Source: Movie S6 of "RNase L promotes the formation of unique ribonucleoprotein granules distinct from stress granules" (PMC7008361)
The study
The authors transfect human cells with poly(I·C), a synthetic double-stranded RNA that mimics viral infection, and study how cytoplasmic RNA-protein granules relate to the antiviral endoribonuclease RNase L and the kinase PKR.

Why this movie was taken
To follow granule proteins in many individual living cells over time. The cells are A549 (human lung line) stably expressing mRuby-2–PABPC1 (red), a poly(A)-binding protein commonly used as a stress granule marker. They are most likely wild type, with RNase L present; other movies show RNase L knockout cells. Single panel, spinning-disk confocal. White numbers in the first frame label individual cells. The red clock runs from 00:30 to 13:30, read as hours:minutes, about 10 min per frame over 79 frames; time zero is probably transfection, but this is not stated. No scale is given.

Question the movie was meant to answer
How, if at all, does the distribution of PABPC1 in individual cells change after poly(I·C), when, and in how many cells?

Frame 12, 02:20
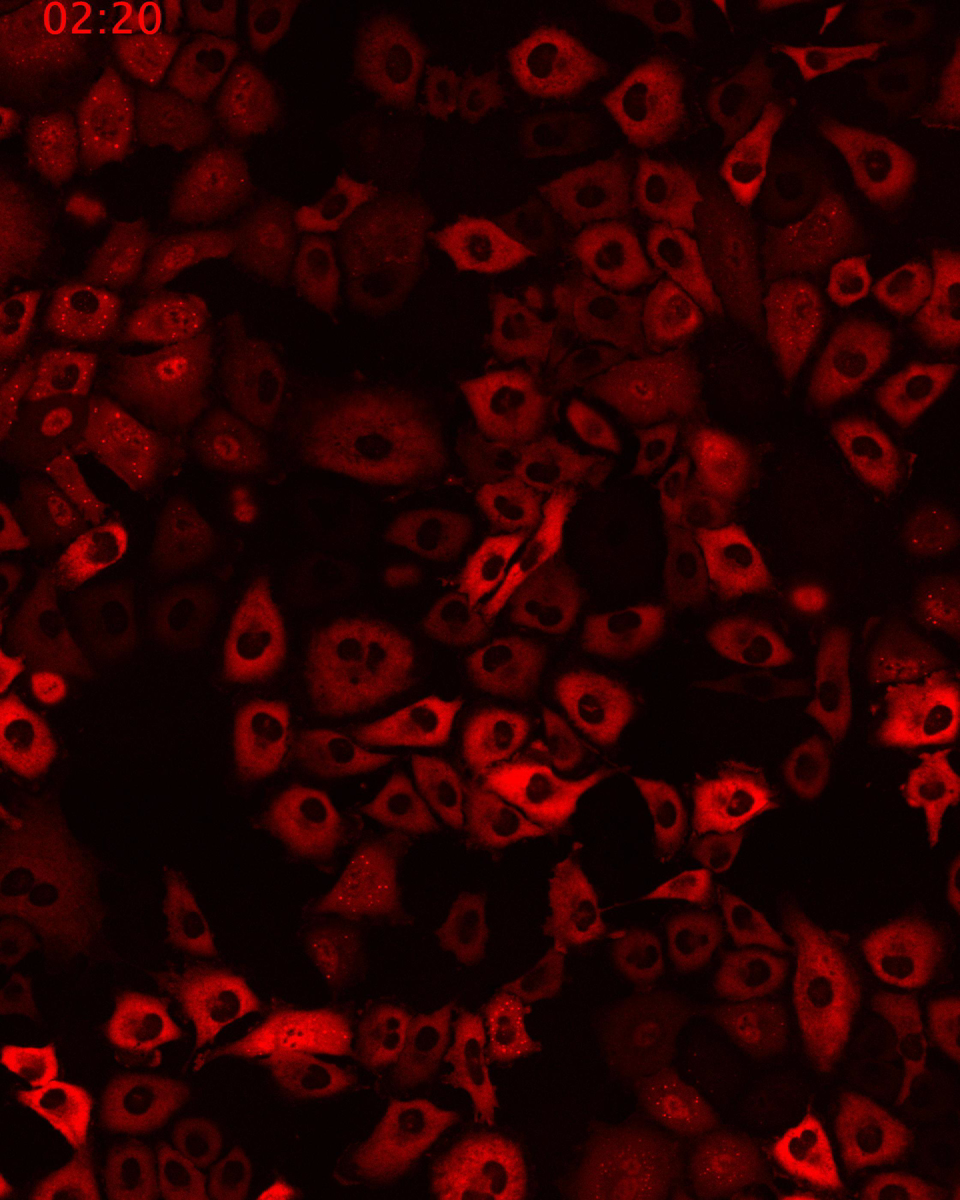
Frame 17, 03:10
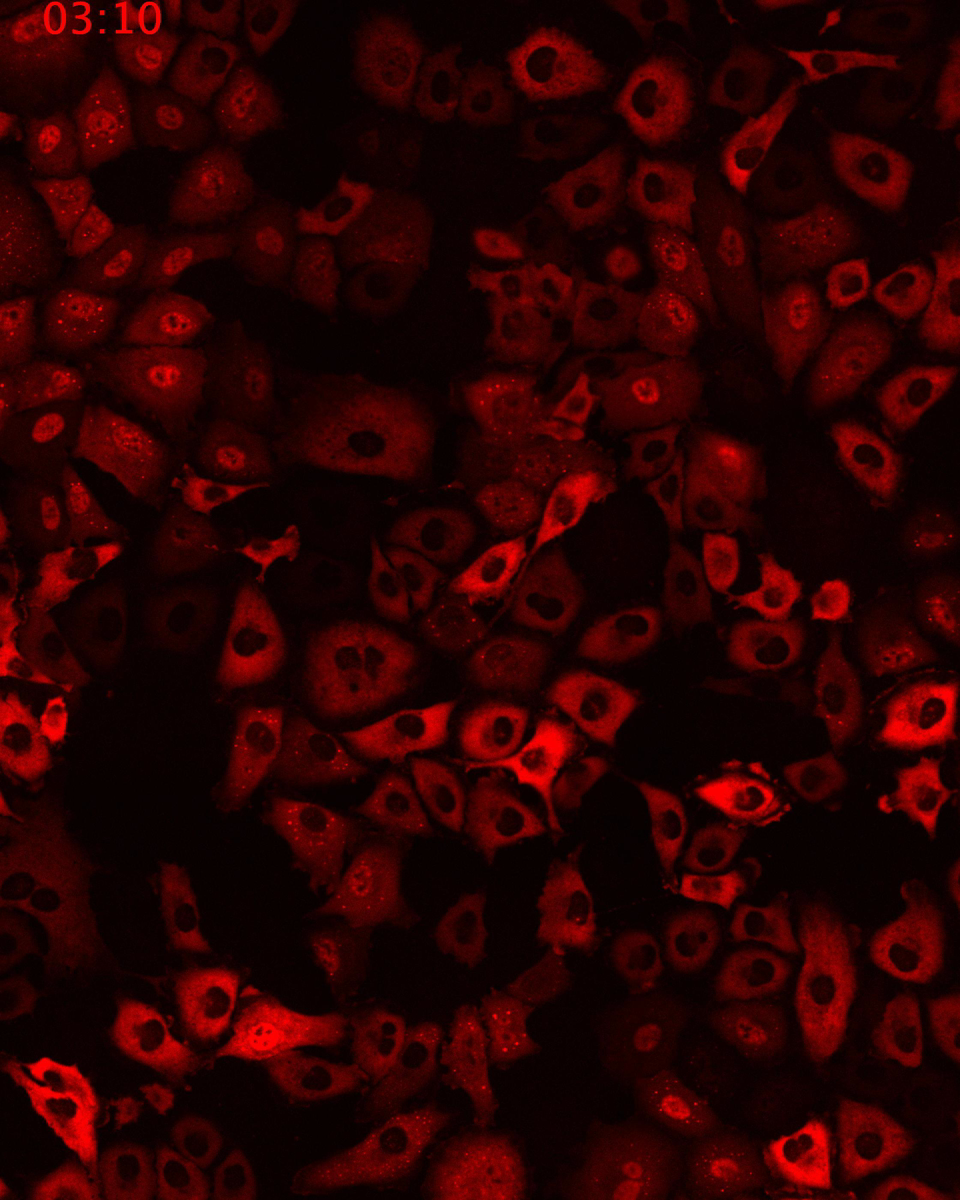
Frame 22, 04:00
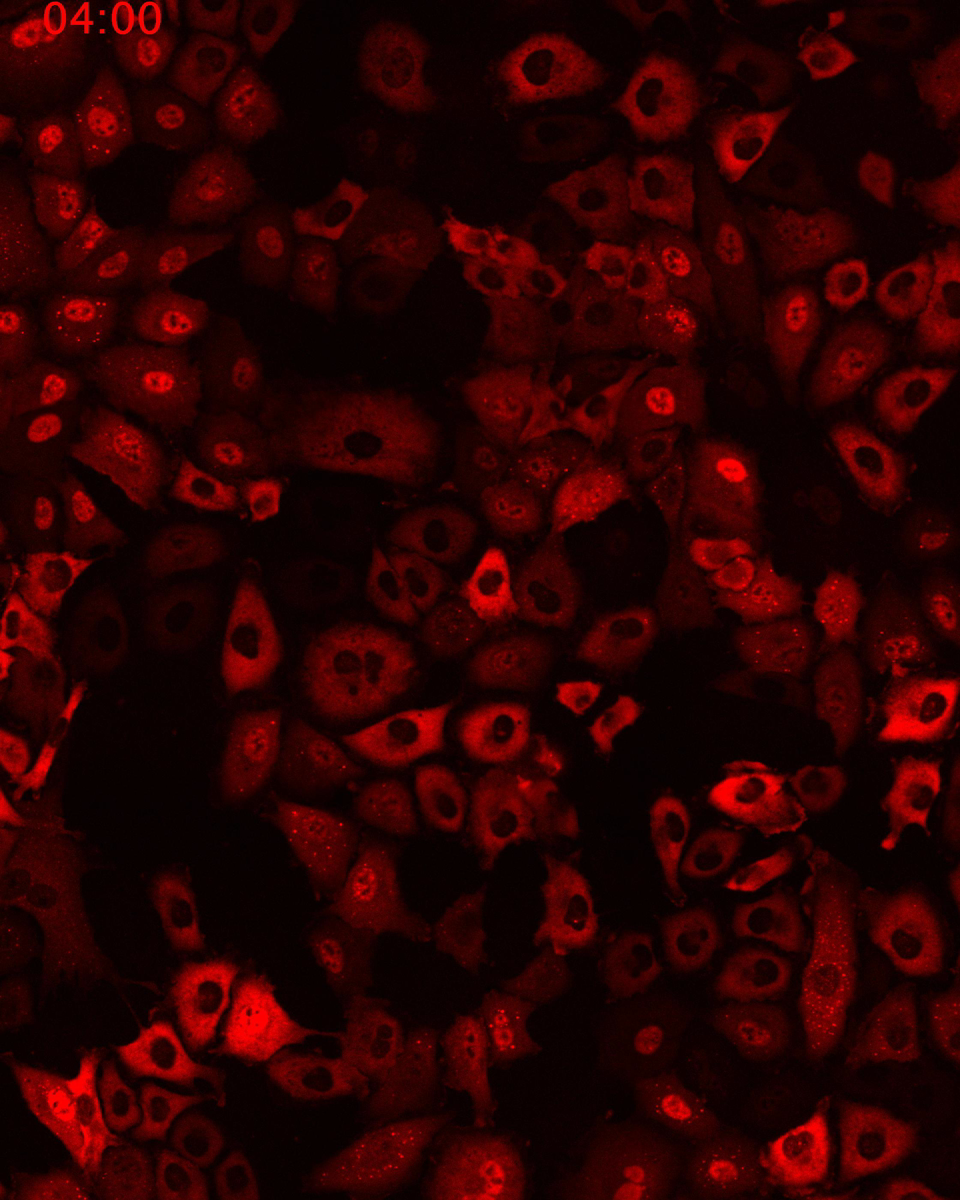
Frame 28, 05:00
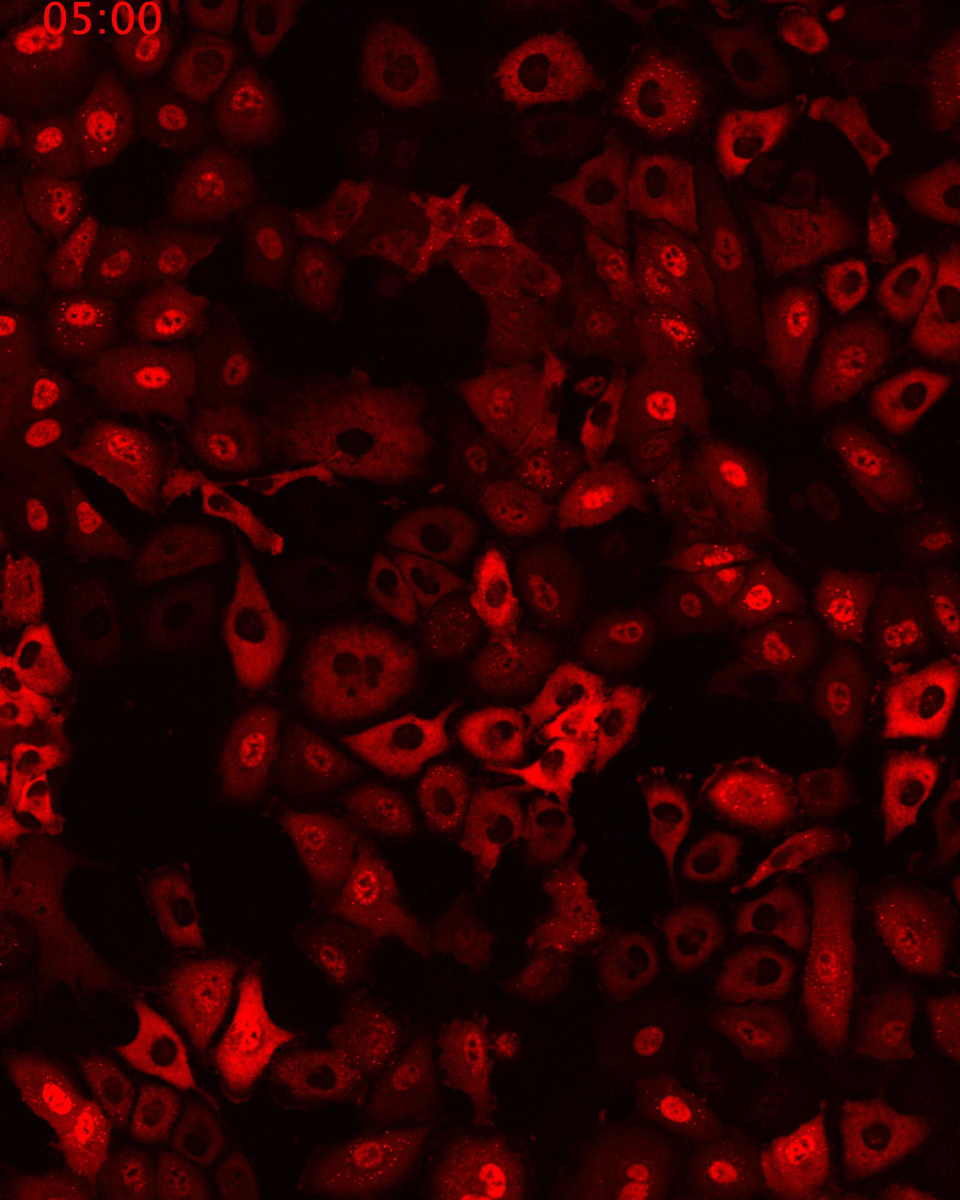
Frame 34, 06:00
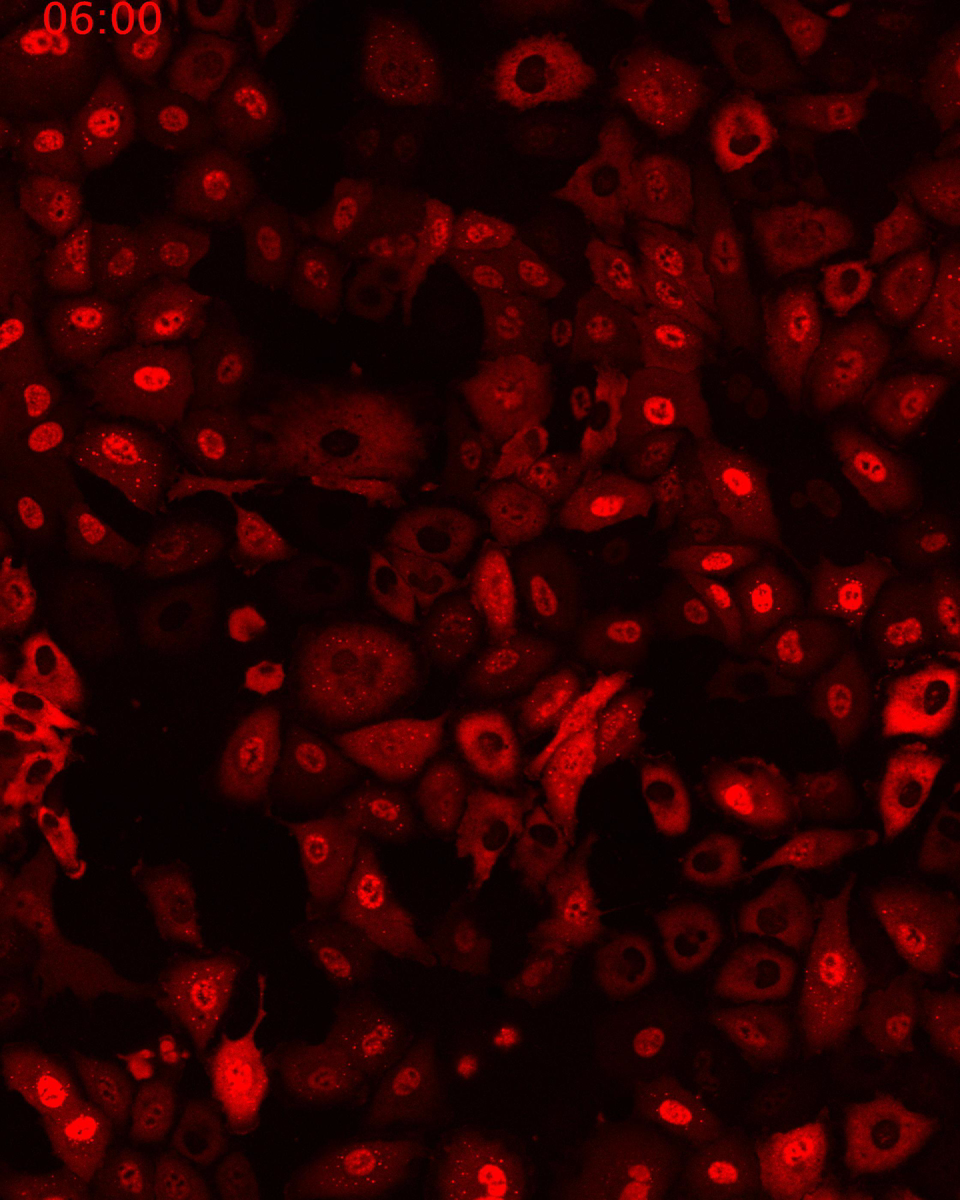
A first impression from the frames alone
PABPC1 relocation reverses and then repeats in the same cell. Cell 2 fills its nucleus by 02:20 and falls to a nucleus about half as bright as its cytoplasm by 09:00. It forms puncta again by 12:30 and refills its nucleus by 13:00. The lower right cell and several upper central cells do this less completely. The second round repeats the first order, granules then import, so this is unlikely to be simple drift. RNase L is known to depend on 2-5A, which is made and degraded; pulsing of RNase L between mRNA resynthesis phases is my inference. Re-exposure to dsRNA from endosomes or dying neighbours is an alternative.

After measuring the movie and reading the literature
Antiviral protein relocation reverses, then happens again
After a dose of fake viral RNA, one human cell moved the RNA-binding protein PABPC1 into its nucleus, fully sent it back to the cytoplasm over about six hours, and then moved it in again, and seven more measured cells did this part way; the cause was not tested.

What is not tested comes first. The movie shows where PABPC1 is, not mRNA, 2-5A or RNase L activity. No other wild-type movie opened is long enough to repeat the observation (0 of 3). The cause is therefore inference.

What is seen: when RNase L destroys cytoplasmic mRNA, PABPC1 gathers in small granules and enters the nucleus (PMC9651596). Cell 2 does this by 02:30. It then empties its nucleus: N/C falls from 1.36 to 0.33 at 09:00, while cytoplasmic signal rises. From 12:20 new granules appear, and by 13:30 N/C is 1.44 and still climbing. Every frame was inspected, and nucleus and cytoplasm change in opposite directions (r=-0.82).

Seven other measured cells fall and rise again, but only part way: 1 of 8 drops below N/C 1. They were chosen because they showed it, from a field with about 79 long bright-nucleus tracks, so no rate is claimed. Four further cells reverse, fully or partly, without repeating, including the lower right cell named by the first reader.

Granules clearly lead the second nuclear rise in 4 of 8 cells. In cell 2 they return with the main rise, but the nucleus had already partly refilled without them. In two cells granule number does not rise after the trough. The claim that the second round repeats the first order is thus only partly right. Two cells have weak nucleus-cytoplasm anticorrelation, and one that looked convincing by eye failed measurement and was dropped.

Five of eight troughs fall at frames 50-52, which could mean a focus shift. It does not: only 3 of 66 tracks dip then, the median is flat and sharpness is smooth.

In crops of the presumed RNase L-knockout movies, granule-bearing cells keep dark nuclei. This supports RNase L control of nuclear entry, but cells were not counted and the automatic counter, which did report bright objects there, was unreliable.

Renewed RNase L-driven decay is the best reading of both bouts (0.55). Its trigger is open: late poly(I·C) release or RNA from dying neighbours, interferon-raised OAS, or 2-5A pulses. A returning export or transcription block is a serious alternative for the partial cases.

The nearest printed result is the paper's own Fig. 4H: stress granules re-assemble in RNase L-knockout cells. It is a different granule and arm, without nuclear entry. Figures 1, 2, 3, 4 and 6 were opened; none plots this movie over time. I found no report of PABPC1 exit and re-entry in one RNase L-expressing cell in six searches, though the group's earlier paper could not be read. A live mRNA reporter with poly(I·C) washout and PDE12 loss would decide.

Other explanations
For the cause of the second bout, given it is renewed decay: 
1. Second exposure: late endosomal release of poly(I·C), or RNA from dying neighbours. For: no washout in the Methods read; deaths occur in the field (E20, E22). Uptake not imaged. About 0.4. 
2. Interferon-raised OAS re-arms cells still holding dsRNA. For: second peaks come late, at 10-13.5 h, and exceed the first in 5 of 8 cells. No readout. About 0.25. 
3. 2-5A made and degraded in pulses. Plausible, no readout. About 0.25.
Instead of renewed decay: 
4. Nuclear retention changes as export or transcription block lifts and returns; RNase L alters both. For: partial reversals, and granules that do not change in (735,623) and (674,271). Against: new granules in 4 cells. About 0.25. 
5. PKR/GADD34 stress granule cycling (Fig. 4H). Real in RNase L-KO cells, but nuclei there look dark in crops, so it may affect granules, not nuclear entry. About 0.1. 
6. Focus, bleaching, tracking swap: rejected for cell 2 (all-frame strip, reciprocal signal) and as a shared event (3 of 66 tracks dip). About 0.03; individual shallow dips could still include local shape change.

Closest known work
Nearest opened: PMC7008361 itself, Fig. 4H. Same: PABP foci disassemble and re-assemble in one live cell after poly(I·C). Differs: RNase L-KO cells, PKR/GADD34 stress granules, no nuclear entry. Left as new: exit and re-entry of nuclear PABPC1 in RNase L-expressing cells. 
PMC9651596 (opened, passages): RNase L sends PABPC1 to the nucleus; no reversal in passages returned. PMC8177694 (opened, passages): export block 'heterogeneous and temporal' between cells; no same-cell return found. PMC13095223 (opened, passages): transcription repressed; no recovery passage found. PMC11672174 (opened, passages): review, nuclear PABPC1, no reversal. PMC8406329 (abstract only): 2-5A set by synthesis and degradation. The group's earlier paper (ref. 18) was tried under a recalled id and not available, a real gap. Oscillating stress granules in virus-infected cells are recalled, not checked.

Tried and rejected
Patch tracking locked on cell edges; its 130 falls were discarded. Bright-nucleus linking replaced it; of 34 interior early-ending tracks many are deaths or segmentation loss. No unbiased per-cell rate was obtained. Automatic counts in the presumed KO movies not used. (247,568) dropped: trace shows no dip. Unusable ring or position values: cell 53 frames 73-79 and; early frames of (899,1130) and (735,623), before their nuclei were tracked. A shared dip near frame 50 was tested and not found.

